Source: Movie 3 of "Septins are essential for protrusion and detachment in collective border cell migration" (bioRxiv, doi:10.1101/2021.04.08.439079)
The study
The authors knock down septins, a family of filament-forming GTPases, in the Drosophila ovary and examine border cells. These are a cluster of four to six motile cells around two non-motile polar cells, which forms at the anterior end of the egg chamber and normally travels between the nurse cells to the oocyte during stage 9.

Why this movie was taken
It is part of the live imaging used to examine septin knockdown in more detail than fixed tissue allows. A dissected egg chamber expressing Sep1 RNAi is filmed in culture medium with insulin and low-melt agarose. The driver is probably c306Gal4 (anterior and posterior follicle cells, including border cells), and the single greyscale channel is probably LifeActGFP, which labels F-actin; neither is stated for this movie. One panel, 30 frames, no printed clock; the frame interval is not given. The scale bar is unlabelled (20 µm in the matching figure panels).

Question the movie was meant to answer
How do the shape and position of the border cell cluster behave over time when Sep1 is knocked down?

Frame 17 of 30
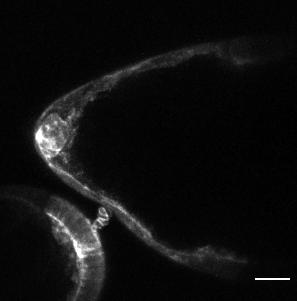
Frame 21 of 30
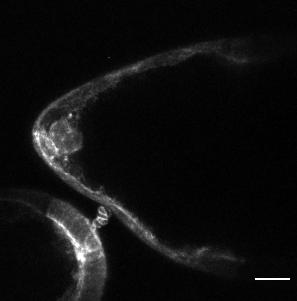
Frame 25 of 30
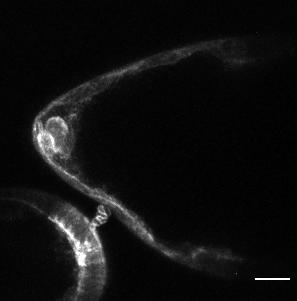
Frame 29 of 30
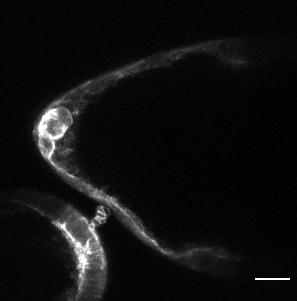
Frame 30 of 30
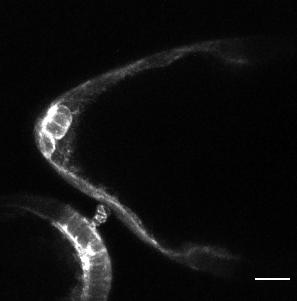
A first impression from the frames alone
A blunt actin-rich knob points outward to the follicle sheet just as the cluster returns. Frames: faint streaks lie in the outer space near the tip in frame 25. In frame 26 a short, bright, blunt knob projects from the upper outer corner of the body towards the sheet. In frames 27-28 the signal spreads along that whole outer face and the body sits back along the tip. Knowledge: productive border cell protrusions normally face the oocyte and pull on nurse cells through E-cadherin. Inference: the cluster may still make a force-bearing protrusion or adhesion, but on the wrong side, so that it hauls itself back to the epithelium. The failure would then be one of polarity, not of missing protrusive or contractile activity. The knob is clear in only one frame and could belong to the follicle sheet or be a cell turning into the plane.

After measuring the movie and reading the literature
Actin knob appears after cluster has mostly returned
In one septin-depleted fly egg chamber, a bright actin bump joins the stuck border cell cluster to the surrounding cell sheet in a single frame, after the cluster had already covered about two thirds of its way back, so the bump more likely marks renewed contact than pulls the cluster home.

Border cells normally leave the anterior epithelium by protruding between nurse cells towards the oocyte. In this Sep1 knockdown the cluster never leaves; it swings once away from the upper follicle sheet and comes back. The first reader saw a bright knob facing the sheet during the return and proposed that the cluster hauls itself back with a wrong-way protrusion. The pulling itself cannot be tested here: there is one event, one channel, no known z information and no control movie with the sheet in view.

The knob is real. In frame 26 a blunt, LifeAct-bright projection about 4 um long runs from the body's upper outer corner through the sheet. It is a projection in 1 of 30 frames; a bright patch at its base stays to frame 30.

Its timing argues against pulling. The gap between body and sheet was 10.7, 10.0, 6.5, 3.9 and 0.7 um in frames 22 to 26, so about 68% of the return came before the knob. The line it later occupies is dark in frames 21-25 (25-35, against 190 in frame 26). Two measurements soften this. The last step, 3.2 um, is cut short by contact, so a late speed-up is possible. And in frame 25 faint streaks do bridge sheet and cluster, about 10 pixels nearer the tip.

Later brightening is not special to the outer face: both rims brighten, and their ratio in frame 26 (1.71) lies within the separated-frame range (1.24-1.92). The same site is bright in 16 of 16 earlier contact frames, and frame 1 has a blunt cap there. Yet so clear a projection occurs in only 1 of 21 contact frames, so contact alone does not predict it.

Other movies help little: 0 of 3 show a knob with a return. Movie 4, also Sep1 RNAi, has pointed actin-rich corners at the sheet in at least 6 of 30 frames, by eye, without a swing, and a long protrusion on the oocyte side. Movies 1 and 2 do not show the sheet clearly.

The paper uses this movie only to show failed detachment; Figure 4N is the same chamber, apparently from early frames, and omits the excursion. The nearest known case is nonstop loss, with non-detaching, tumbling clusters that protrude sideways and backwards.

My reading, an inference (about 60%), is an actin-rich border cell corner or junction seen as the cluster regains contact and turns. A follicle-cell origin or section effect remains open; hauling is unlikely (about 10%).

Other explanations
(a) Knob belongs to, or is a junction within, the follicle sheet: about 0.15. For: it spans the sheet; sheet spots of up to 113 occur in frame 25 about 5 px from the knob tip. Against: brightness is highest at, and continuous with, the body; similar sheet spots sit elsewhere in frames 23-24, so the spot is not a specific precursor.
(b) Section or rotation effect: about 0.13. For: one frame only, internal outlines change between frames, both rims brighten on return; slice or projection is not stated. Against: the base patch persists for 5 frames.
(c) Force-bearing wrong-way protrusion or adhesion hauling the cluster back: about 0.1. For: right direction, contact persists afterwards, the final step (at least 3.2 um) is larger than the one before (2.6 um), and streaks bridge sheet and cluster near the tip in frame 25. Against: 68% of the return came first; in frames 21-25 the knob line is dark (25-35); the streak bridge also postdates most of the return. A faint outward wedge at the turning point, frame 22, does not reach the upper sheet.
The wider claim of polarity failure is not supported: a Sep1 RNAi cluster in Movie 4 makes a long protrusion towards the oocyte side (1 of 1 cluster). The detector found 7 protrusions in Movie 1 and 2 in Movie 2, none facing the rear; but it uses an assumed axis, misses small bumps visible in Movie 2, and so is weak evidence. In Movie 2 the cluster centre moves from x = 31.5 to 16.6 um, opposite to the control's direction, which by itself would fit misdirected movement if the axis is the same.

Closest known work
Nearest: PMC8129793 (nonstop/USP22; passages opened). LifeAct-GFP live imaging of clusters that fail to delaminate, tumble and protrude to sides and back; front/side/back 13.1/79.5/7.4% in its Video 4, and 32.3% back protrusions even in its control video. Same: non-detaching, turning cluster with protrusions off the oocyte axis. Differs: gene; protrusions not tied to a return to the sheet.
PMC6718686 (Misshapen; passages opened): knockdown clusters extend several prominent protrusions yet stay attached to follicle cells; controls also have small side protrusions. Differs: gene, larger protrusions.
PMC9519887 (passages opened): slbo mutant clusters are round and motile without front extensions; wild-type clusters jiggle before delaminating. Differs: no sheet-directed knob in the passages read.
Left as new: only that one Sep1 RNAi cluster makes one large inward excursion and shows one sheet-spanning actin knob on re-contact. Full texts were not read; no septin border cell paper besides the preprint appeared in the searches.

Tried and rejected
Drift and duplicated frames as causes: rejected. Sheet bulging under the knob: about 1 px, confounded by brightness. Selective outer-face recruitment: rejected, both rims brighten; but across all frames the outer/inner ratio is higher when separated (Spearman 0.55), so the outer side is relatively bright throughout. Frame-25 streaks and sheet spot as precursors: different position or non-specific, although the streaks do bridge near the tip. My earlier statement that the return was at least as fast before the knob is withdrawn. Gap and rim measures use fixed lines and eye-set centres and cannot resolve less than about 1.7 um from the sheet edge; one of five lines read contact already in frame 25. The fixed-column body-top measure fails once body and sheet merge. Sheet-spot prominence did not single out frame 26 (1.73, against 1.24-1.99).

